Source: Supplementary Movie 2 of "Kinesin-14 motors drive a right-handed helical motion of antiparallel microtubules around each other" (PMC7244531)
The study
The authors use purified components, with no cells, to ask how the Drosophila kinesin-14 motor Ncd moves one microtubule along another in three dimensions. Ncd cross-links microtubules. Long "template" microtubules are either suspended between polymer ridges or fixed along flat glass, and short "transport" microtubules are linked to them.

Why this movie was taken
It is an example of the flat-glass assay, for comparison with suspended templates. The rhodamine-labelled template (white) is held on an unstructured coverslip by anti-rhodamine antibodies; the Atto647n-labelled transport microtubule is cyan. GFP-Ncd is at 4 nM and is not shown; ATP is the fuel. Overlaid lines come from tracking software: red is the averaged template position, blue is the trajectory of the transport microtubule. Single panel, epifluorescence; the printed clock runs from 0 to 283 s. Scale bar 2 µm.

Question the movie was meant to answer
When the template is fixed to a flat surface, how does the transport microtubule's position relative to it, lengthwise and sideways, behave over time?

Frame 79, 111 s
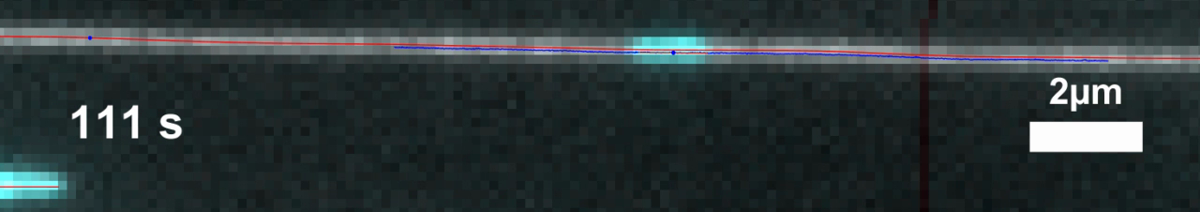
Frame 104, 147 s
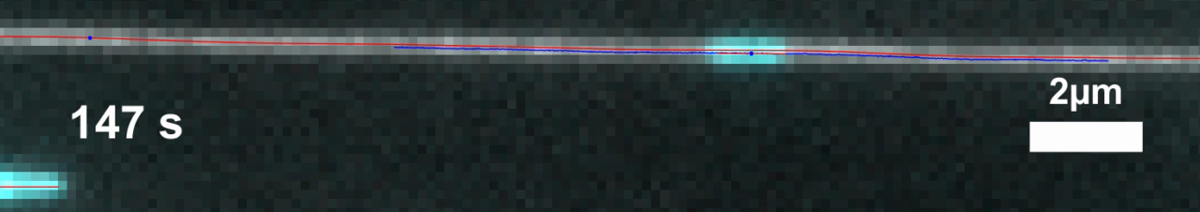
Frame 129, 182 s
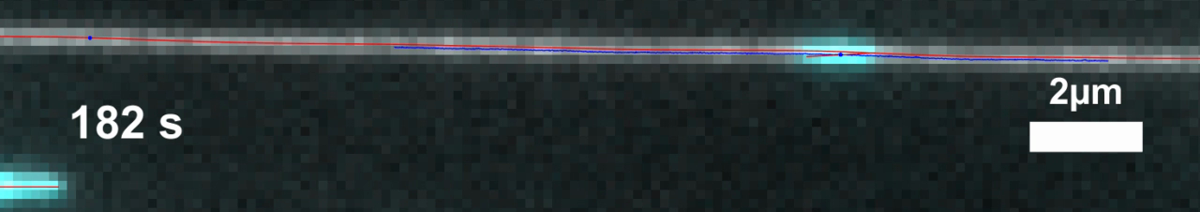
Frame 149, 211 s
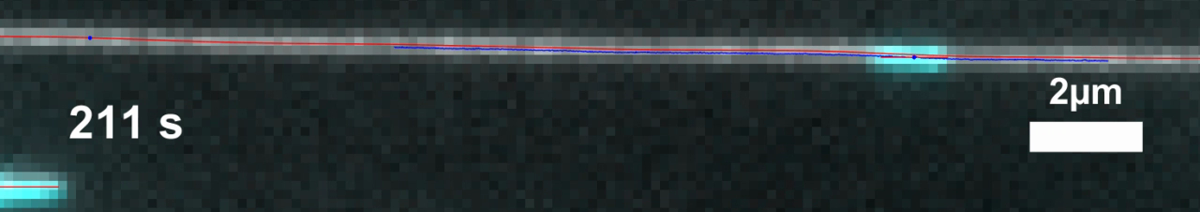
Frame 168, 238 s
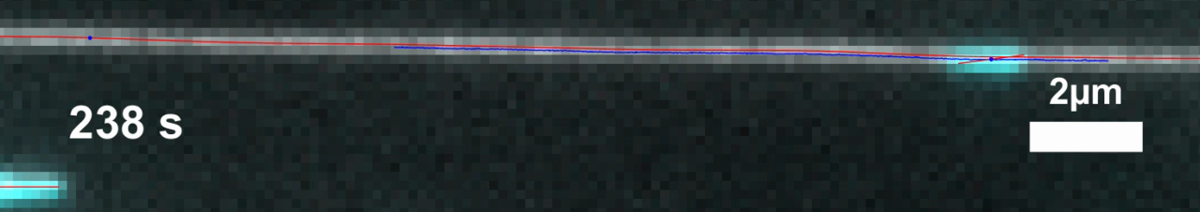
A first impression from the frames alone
The microtubule that slid at about 50 nm/s is arrested for the rest of the movie after flipping over. Seen: before folding, this microtubule slid outward at about 50 nm/s. From about 108 s its visible part lies along the template with its end at the tip and does not move detectably for about 170 s, while the tracked microtubule nearby keeps sliding, so ATP and active motor are still present. Established: earlier work found Ncd slides antiparallel pairs and statically cross-links parallel pairs. Inference: the flip reversed relative polarity, giving a within-pair test of polarity-dependent sliding versus locking. Attachment to antibody or glass, or a jam at the template end, would look the same.

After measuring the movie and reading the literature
Microtubule stops at track end, flips, stays locked
In one event, a microtubule pushed along a fixed track stopped with its tail held at the track's tip, swung about that point for half a minute, then folded back along the track and did not detectably move for the remaining three minutes, a behaviour the authors themselves describe for this motor in their reply to reviewers.

What is missing comes first: polarity marks, the motor channel, washout and the uncropped field are not available, and this is one event (1 of 1 microtubule reaching a tip in this movie).

The event is real. A second transport microtubule enters on the lower template and slides outward at about 55 nm/s. When its trailing end reaches the template tip, at about 73 s, sliding stops: the trailing edge drifts by about -0.5 nm/s over frames 53-67 while the free length swings about the tip. Between 107 and 108 s it folds back onto the template. From then its visible tip has a standard deviation of 24 nm and a slope of -0.23 nm/s, about 40 nm in 175 s and under one native pixel. Artificial shifts of 1-2 nm/s are recovered by the same fit, and the tracked neighbour slides at 45.6 nm/s. ATP loss and frozen frames are excluded.

Two measurements go against the first reader's wording. Lengthwise motion ended about 34 s before the flip, when only the trailing end was attached, so the same overlap was not compared in two polarities. And two earlier swings past vertical did not lock.

The polarity argument is still sound as inference. Ncd moves antiparallel microtubules plus end first toward the template minus end. A filament held by its trailing end and rotated back must lie parallel, and parallel pairs are locked in this paper (N = 31, suspended templates). Ncd is said to gather at minus ends in parallel overlaps, which would suit a tether. An end trap or sticking to the surface remains possible; free swinging and alignment with the template make sticking less likely.

It is not new. In the peer review file the authors write that they occasionally see transport microtubules flip at the template minus end, and that these probably become parallel and locked. It is absent from the main-text and supplement passages searched and the figures viewed. Static cross-linking of parallel pairs is established for Ncd and KlpA, and flips that switch motility on are reported for KIF11. No second flip appears in 3 of 3 other movies, but no microtubule was seen to run off a tip there, so they hardly test it. Tip spots in Supplementary Movie 4 may be related; their identity is untested.

What remains is a clear example with a measurable pivoting dwell before locking: a good illustration, of low interest as a discovery.

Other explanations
1. Simple end trap: the tip tether alone (motor accumulation or a defect) holds the microtubule before and after. For: the stop precedes the flip. Against: the folded part lies quietly along the template instead of swinging, so lateral bonds were added; an antiparallel pair would be expected to slide. It may coexist with polarity locking. As sole cause about 0.1.
2. Non-specific sticking to glass or antibody after the fold. For: hidden outer end; no washout. Against: the transport is Atto647n-labelled, it swung freely for 34 s, and it came to rest along the template. About 0.08.
3. Folded pair is antiparallel because the microtubule bent rather than swivelled. Against: the visible filament swings from its end and no hairpin is seen; saturation prevented an intensity test. About 0.01.
4. Imaging freeze or ATP loss: excluded. Under 0.01.

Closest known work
Nearest: PMC7244531 (source, opened): its peer review file states the flip and lock. Left as new: only the time course of one event (about 34 s of pivoting, then a stable overlap).
PMC5992172 (passages opened): same motor, full-length Ncd, only antiparallel microtubules slide and parallel ones are static; slow sliding near 60 nm/s, close to 55 nm/s here; no end flip in the passages.
PMC5216134 (passages opened): KlpA slides antiparallel and statically cross-links parallel pairs with polarity marks; cites Ncd accumulation at minus ends between parallel microtubules; no flip in the passages.
PMC10987665 (passages opened): for kinesin-5 KIF11, microtubules not moving forward began moving rapidly 'after flipping its orientation': the reverse switch with another motor.
Fink et al. 2009, Nat Cell Biol, is the primary Ncd source; not found in the searchable library, not opened; known here only through citations.

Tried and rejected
Sideways offset of the folded microtubule and intensity test for a doubled-over filament: rejected for saturation and cropping. Pixel scale from checks: corrected in a check. ±5 nm/s injected shifts: fit fails. My earlier statement that Movie 4 tip spots persist in every sampled frame was narrowed: spot C is weak in 9 of 550 frames. Literature searches returned no other Ncd end-flip paper by title or abstract.

